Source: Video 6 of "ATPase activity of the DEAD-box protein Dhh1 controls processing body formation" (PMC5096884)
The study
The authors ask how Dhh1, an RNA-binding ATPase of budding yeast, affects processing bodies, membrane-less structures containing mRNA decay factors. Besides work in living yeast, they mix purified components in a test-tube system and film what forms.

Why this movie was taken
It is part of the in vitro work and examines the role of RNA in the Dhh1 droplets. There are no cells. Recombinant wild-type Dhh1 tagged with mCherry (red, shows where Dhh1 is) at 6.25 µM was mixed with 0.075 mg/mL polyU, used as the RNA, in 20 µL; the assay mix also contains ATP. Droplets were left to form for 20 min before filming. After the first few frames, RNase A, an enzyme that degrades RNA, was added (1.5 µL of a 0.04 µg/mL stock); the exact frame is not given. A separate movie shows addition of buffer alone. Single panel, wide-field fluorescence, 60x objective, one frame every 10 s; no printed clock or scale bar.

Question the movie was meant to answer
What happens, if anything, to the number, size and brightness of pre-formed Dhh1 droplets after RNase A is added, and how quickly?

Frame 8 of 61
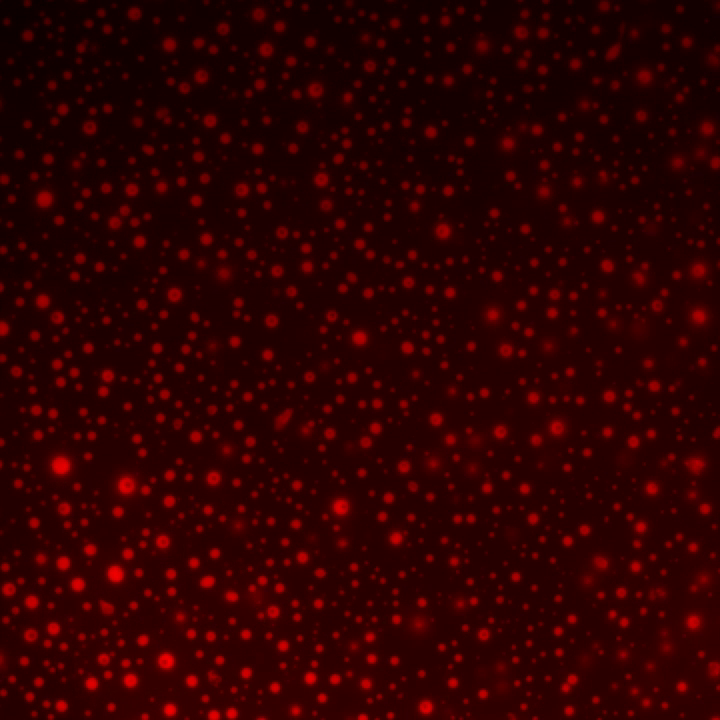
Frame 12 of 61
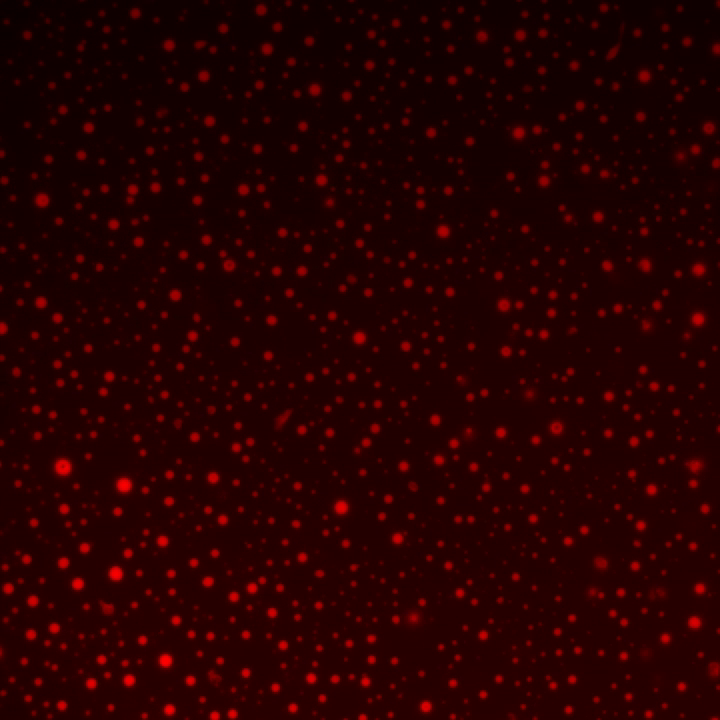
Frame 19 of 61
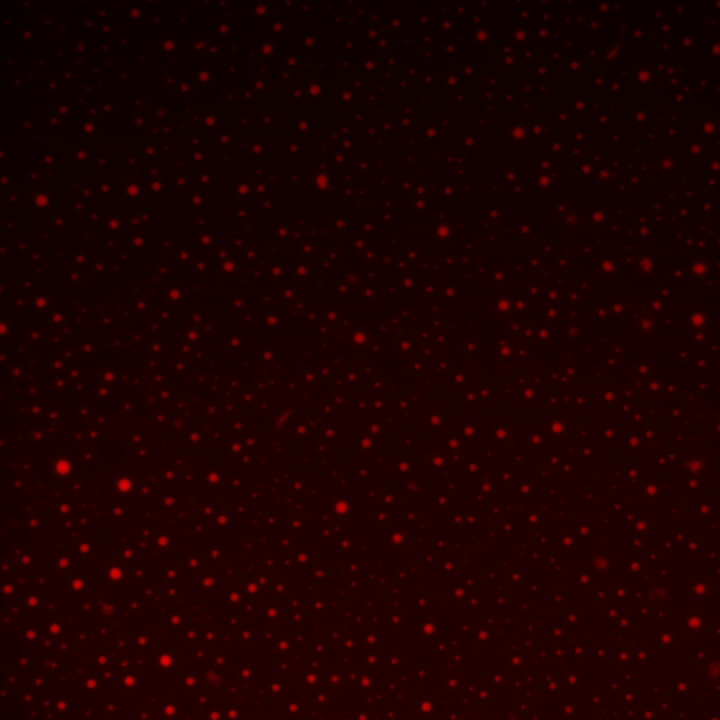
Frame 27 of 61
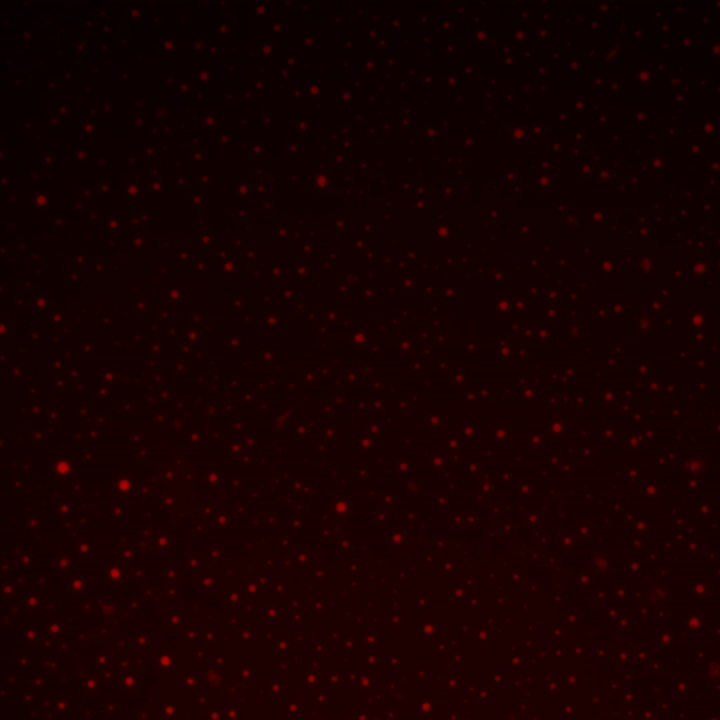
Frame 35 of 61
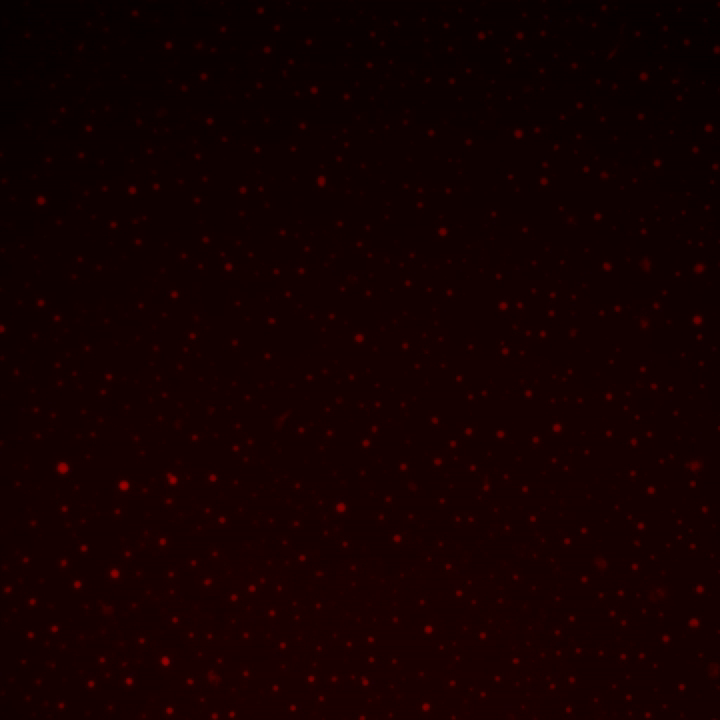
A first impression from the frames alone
Dissolution is two-phase and stops short: fast loss for about 2.5 min, then a long-lived Dhh1 remnant, much of it at the original droplet positions. Seen: after the mixing disturbance, droplets shrink quickly to about frame 19, then ever more slowly. Many faint, near resolution-limited spots stay where larger droplets had been until the end. Established: a simple liquid droplet in undersaturated solution should shrink faster as it gets small and then vanish, and near saturation small droplets should feed large ones. Here small spots linger and large ones do not grow. Inference: the remnant may be a different material from the starting liquid, such as a core of protected or short polyU, Dhh1-Dhh1 contacts, or a Dhh1 layer stuck to the glass. The simplest alternative is incomplete digestion, since the enzyme is only about 0.2 nM by the stated dose. Glass adsorption alone is unlikely, because condensates in suspension also survive.

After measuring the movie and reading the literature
RNase dissolves Dhh1 droplets but leaves remnants
When an RNA-cutting enzyme was added to droplets of the yeast protein Dhh1, most of their material was lost within minutes, but about 40% of the isolated droplets left a small spot in place ten minutes later, for a reason this movie cannot settle.

What cannot be settled comes first: no movie here has labelled RNA, bleaching recovery, a second RNase dose or passivated glass, so the material of the remnant is untested. One test I could run, whether RNase and Not1 leave the same kind of remnant, came out partly against a shared cause.

Seen. After the disturbance at frames 5-6, settled Dhh1 droplets lose most of their signal with time constants of about 65-115 s and then slow sharply; exponential plus constant beats a single exponential in 4 of 4 size classes. Extrapolated R-squared shrinkage would remove over 99% of 412 larger droplets by the end, yet 98% still hold more than 5% of their frame-9 signal. Counted from the true start, 509 of 1,280 isolated droplets (40%) leave a spot in place, against 0.6% of empty positions; most do not. Retention is 20 of 320 for the smallest quarter and 173 of 320 for the largest. About 4.0% of the starting signal remains, against 51% in buffer.

'Stops short' needs narrowing. In 576 dimmer remnants late fading is not clearly different from buffer droplets of equal brightness. In the 174 brightest it is clearly faster (8.9 vs 6.2 and 9.9 vs 2.0 %/100 s), so they are still shrinking.

The informative comparison is Not1, which dissolves droplets without nuclease. There 267 of 1,013 droplets leave a spot, 3.7% of signal. That supports a leftover independent of RNA cutting. Against it, retention after Not1 does not depend on droplet size, only 282 of 710 end spots sit on old droplets, and they are more irregular. The agreement in amount may be chance.

Inferred. I lean to a poorly exchanging Dhh1 fraction (about 40%), closely followed by incomplete digestion or a slow last stage (35%), with adsorption to the plate (20%) also open. Late arrivals from suspension, two of which are the two brightest of 767 spots at f61, show undissolved material above the plate and fit incomplete digestion. The printed enzyme dose cannot decide, because the mix lists RNase inhibitors.

The source paper shows the 10-minute spots after both treatments in Figure 6C but says only that number and size decrease. The nearest later paper, PMC9156751, describes arrested Dhh1 condensates and aged droplets that resist dilution, but fluid fresh polyU droplets. What is left as new is a count and a time course of an already pictured remnant: real, modest, of unknown cause.

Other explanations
1. Incomplete digestion or slow last stage of dissolution: about 35%. For: the 174 brightest remnants shrink faster than matched buffer droplets; retention grows with droplet size as expected if big droplets simply take longer; RNase inhibitors are in the Methods mix; two of the latest arrivals are the two brightest spots of 767 at f61 (125 and 121; next 82), and the f28 arrival falls about 42% (5881 to 3424), so undissolved material is present above. Against: shrinkage slows instead of accelerating, and Not1 also leaves spots. The printed dose settles nothing: with inhibitor as listed, little digestion would be expected (my estimate), so dose or recipe may be misprinted.

2. Dhh1 adsorbed to the plate: about 20%. For: spots do not move, and Not1 leaves irregular patches with little dependence on droplet size. Against: RNase remnants are compact and round. Only 7 new bright spots were counted in the RNase movie from f21 to f61, too few to exclude adsorption, so the first reader's 'glass adsorption alone is unlikely' is not established.

3. Bleaching, focus, drift or display as the whole cause: <5%. Buffer droplets do not collapse and registration is stable. Bleaching or drift can account for most of the late fading of dim remnants.

4. Dissolution halted because solution became saturated: unlikely. Background falls from 36 (f7) to 17 (f43-48) and the 6 brightest droplets do not grow; bleaching and dilution also lower background, so this is not excluded.

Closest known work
Nearest, opened: PMC9156751, same protein and overlapping authors. Same: RNase A dissolves Dhh1/polyU droplets (Fig 2c legend, 36 uM enzyme); Dhh1 condensates can hold arrested subpopulations, and day-5 droplets no longer dissolve on dilution. Different: fresh full-length polyU droplets were 100% low-viscous in one comparison and dissolved on dilution on day 0; no remnant after RNase is described in the passages read. Left as new: the measured slow-down and remnant count in 20-min droplets.

PMC6366900 (opened): Not1 dissolves Pat1-Dhh1 condensates; no RNase remnant in passages read.

PMC7008361 (abstract in search only): small punctate bodies during RNase L activation in cells; cellular, a different assembly.

PMC12107180 (abstract in search only): MEX-5 dissolves PGL-3/RNA condensates by altering RNA availability; different protein and mechanism.

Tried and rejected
Neighbour light as cause of the plateau: empty-spot subtraction left it. Unmatched late-loss comparison (8.8 vs 3.3 %/100 s) exaggerated the gap; matching narrowed it in dim classes but not in the two brightest. A common remnant pool with one size law for RNase and Not1: came out against. A claim that the remnant is volume-proportional: dropped, because the buffer slope is not a clean 1. Loose arrival counts (18 in the RNase movie, 180 in buffer) included brightening of old spots; the stricter count is 7 RNase, 2 buffer, 18 Not1. Mild spatial difference: remnant 0.18-0.20 at the right against 0.12-0.15 elsewhere.

